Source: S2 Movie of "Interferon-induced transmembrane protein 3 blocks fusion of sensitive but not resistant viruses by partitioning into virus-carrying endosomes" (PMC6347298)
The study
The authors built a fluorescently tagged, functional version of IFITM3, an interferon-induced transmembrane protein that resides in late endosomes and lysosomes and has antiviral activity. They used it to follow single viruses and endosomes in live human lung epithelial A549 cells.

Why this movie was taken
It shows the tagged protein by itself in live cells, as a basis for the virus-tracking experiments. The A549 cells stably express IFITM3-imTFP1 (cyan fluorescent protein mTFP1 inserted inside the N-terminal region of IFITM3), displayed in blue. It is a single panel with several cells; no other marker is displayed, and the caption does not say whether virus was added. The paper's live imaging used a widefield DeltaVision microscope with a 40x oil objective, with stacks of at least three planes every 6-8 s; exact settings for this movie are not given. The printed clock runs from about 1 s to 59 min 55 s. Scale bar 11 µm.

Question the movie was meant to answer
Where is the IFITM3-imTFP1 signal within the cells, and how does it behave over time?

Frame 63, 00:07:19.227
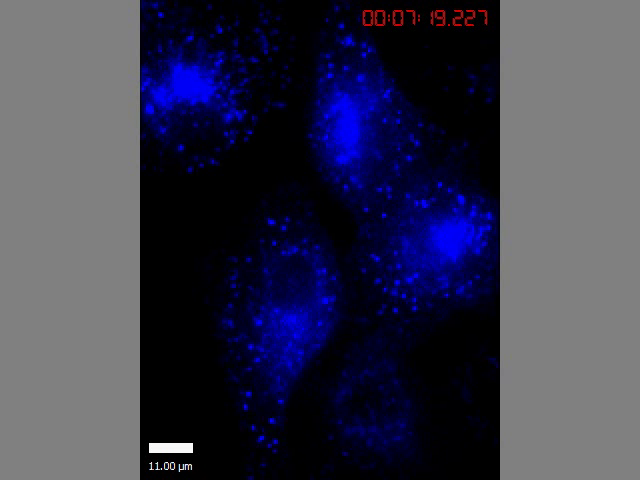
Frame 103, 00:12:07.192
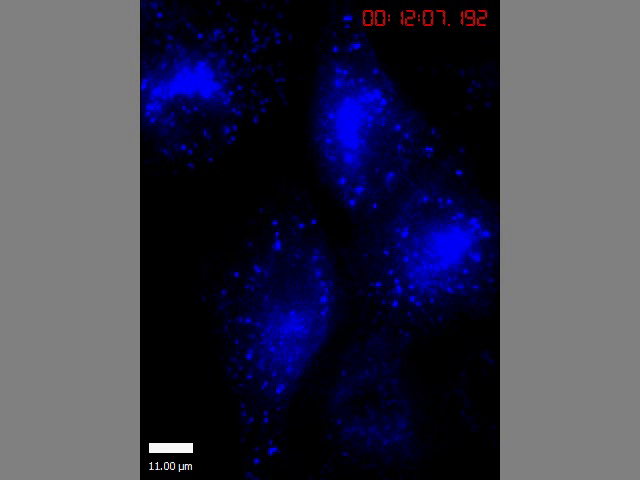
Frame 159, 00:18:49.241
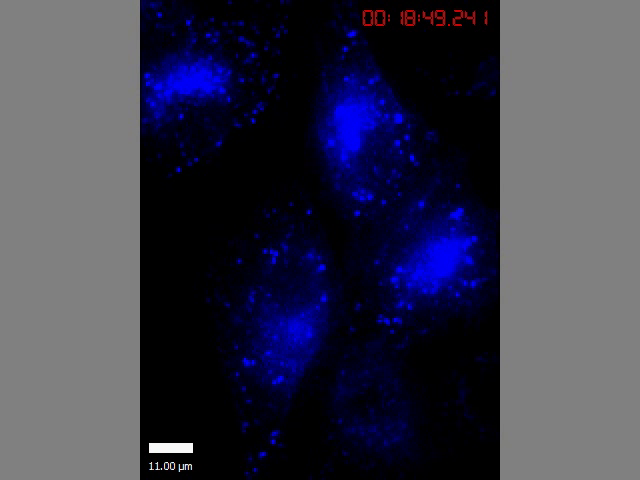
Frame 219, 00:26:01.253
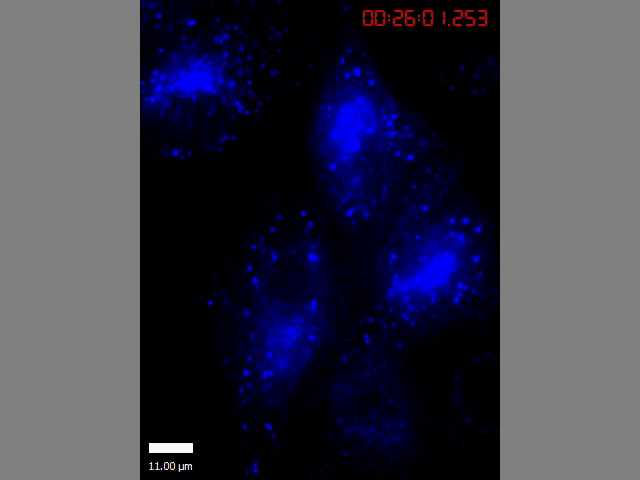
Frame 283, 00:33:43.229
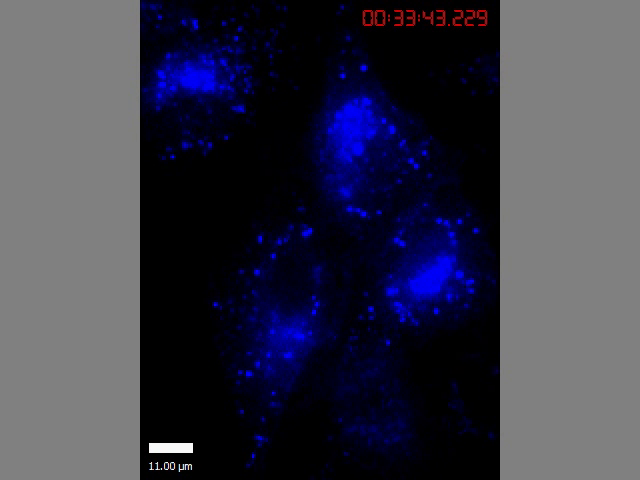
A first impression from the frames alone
One cell moves its whole IFITM3 organelle cluster about 15 µm while neighbouring clusters move much less. Seen: from about 7 min the cluster's centre shifts toward the central and faint cells at well under 1 µm per minute. It narrows to a slanting band by about 22 min, loosens from about 30 min and is compact again by 49 min. The notes give about 15 µm in total, against 2-7 µm for the other clusters, and the faint cell's outline stays put, so stage drift does not explain it. The shift begins before the gap beside this cell has closed (about 15-26 min). Established: late endosomes and lysosomes gather at the microtubule-organizing centre through dynein, and individual runs are far faster than this. Inference: the organizing centre or nucleus is being repositioned, perhaps linked to the forming cell contact, and carries the antiviral compartment with it. This could change which side of the cell has dense IFITM3 coverage.

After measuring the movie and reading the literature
Endosome patch outpaces its own advancing cell
In one cell, a dense patch of antiviral-protein endosomes moved about 15 µm in an hour, partly because the cell's own edges advanced the same way (roughly 5-11 µm) and partly because the patch shifted several µm forward within the cell.

What could not be tested comes first: there is no nuclear, centrosome or membrane marker, and 0 of 3 other movies opened shows a whole cell. Everything below is 1 cell of 4 with a trackable cluster.

The displacement the first reader saw is real. The cluster in the right-hand cell moves 13.5 µm from first to last frame, 15 µm from its early turning point; the other three move 2.7, about 4 and 7.9 µm. The faint reference cell shifts about 1.5 µm, nearly all in the first minutes, so drift is not the cause. Bleaching and rising sharpness affect the bright cells alike. Narrowing to a slanted band is supported; loosening followed by re-compaction is not.

The missing comparison was the cell itself. Its edges do move: between frames 41 and 495 the rear advances about 10-11 µm and the free lower edge about 6-9 µm along the travel axis. The cell is therefore not stationary. But the cluster does not just ride along. Between about 7 and 26 min it advances 9.9 µm while the rear advances about 5 µm and the lower edge 2.5-5 µm. Only afterwards does the rear keep pace. The streak at the border with the central cell moves just 1-3 µm. These numbers count against my initial reading of simple carriage, and support part of the first reader's: several µm of movement are internal.

I favour ordinary cell-body translocation: contents, probably including the nucleus, shift forward inside an advancing, shortening cell and the rear retracts after and alongside. In cluster-centred frames the dim zone appears to stay on the upper-left side, but this is by eye. Tracking that zone gave 2.8-18.5 µm and vesicle spacing gave no stable rim, so movement with the nucleus is inferred, not shown. Centrosome-led repositioning remains possible; its link to the new contact rests on coincidence in one cell. The rear edge may include some of the central cell, and the image border clips the right-hand cell.

The paper uses the movie to illustrate retrograde and anterograde endosome transport. The figures viewed, including fixed cells with the same one-sided cluster and the remaining IFITM3 cell images, plot no cluster position. Nuclear movement with or within the cell, coupled to the centrosome and at tens of µm per hour, is published in glioma cells; autolysosomes lie ahead of the nucleus in migrating cells. What is left as new is one more example with IFITM3 as the marker.

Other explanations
(1) Active repositioning of centrosome or nucleus as the main event, perhaps linked to the contact: about 20%. For: cluster leads both edges by about 5-7 µm in the fast phase; streak hardly moves; spots 16-20 µm behind the cluster increase between frames 63-102 and 159-218, as if it leaves peripheral vesicles behind. Against: rear and lower edges also advance, so the cell is not stationary; contact link rests on one event. (2) Pure passive carriage by the whole cell (my first reading): about 7%; against: a check fast phase. (3) Focal tilt, bleaching or changing out-of-focus haze: about 4%; sharpness and bleaching change in all bright cells but one cluster moves 13.5 µm. Cannot be fully excluded for the shape changes. (4) Selective dynein-driven gathering of vesicles into a new place: about 4%; the mass stays coherent, but exchange of single vesicles was not measured. (5) Stage drift: below 1%. Remaining uncertainty for all: the rear edge near the junction may include the central cell, and the right cell is clipped by the image border.

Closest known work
Nearest, opened: PMC3972233, patterned glioma cells. Same: nuclear movement either with the whole cell (U87, actomyosin) or within it (C6, dynein), centrosome and nucleus strongly correlated, median speeds about 29 and 50 µm/h against about 15 µm/h here. Differs: no IFITM3 or lysosomes, no A549, patterned substrate. Opened: PMC8534269, autophagosomes and autolysosomes lie in front of the nucleus in migrating HEK-HT cells; same front placement, different marker and cells. Opened: PMC7463699, rear retraction and forward cell-body translocation described for fibroblasts; no lysosomes. Opened: PMC6631848, endogenous IFITM3 clusters in A549; the passages read have no hour-scale tracking and call for live microscopy of labelled IFITM3. Search openings only, not opened: PMC9179490, PMC10354229, PMC8487646. Left as new: only that this marker, IFITM3 in an A549 cell, is seen doing it, in 1 cell.

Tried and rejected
My own first claim, that the cluster is mostly carried by the cell, was narrowed after measuring edges and cluster over equal intervals. Nuclear-zone patch tracking: 2.8-18.5 µm, unstable. Vesicle-rim distance from spot counts: no stable peak, inconclusive. Whole-cell patch: 7-8 µm, mixes borders, neighbours and contents, although that too is less than the cluster. Lower-left front on the central axis cannot be separated from the faint cell. Stage drift rejected; focus rejected for the displacement. Edge lines 16 µm right run off the cell or image and were not used. Other movies too tightly cropped.

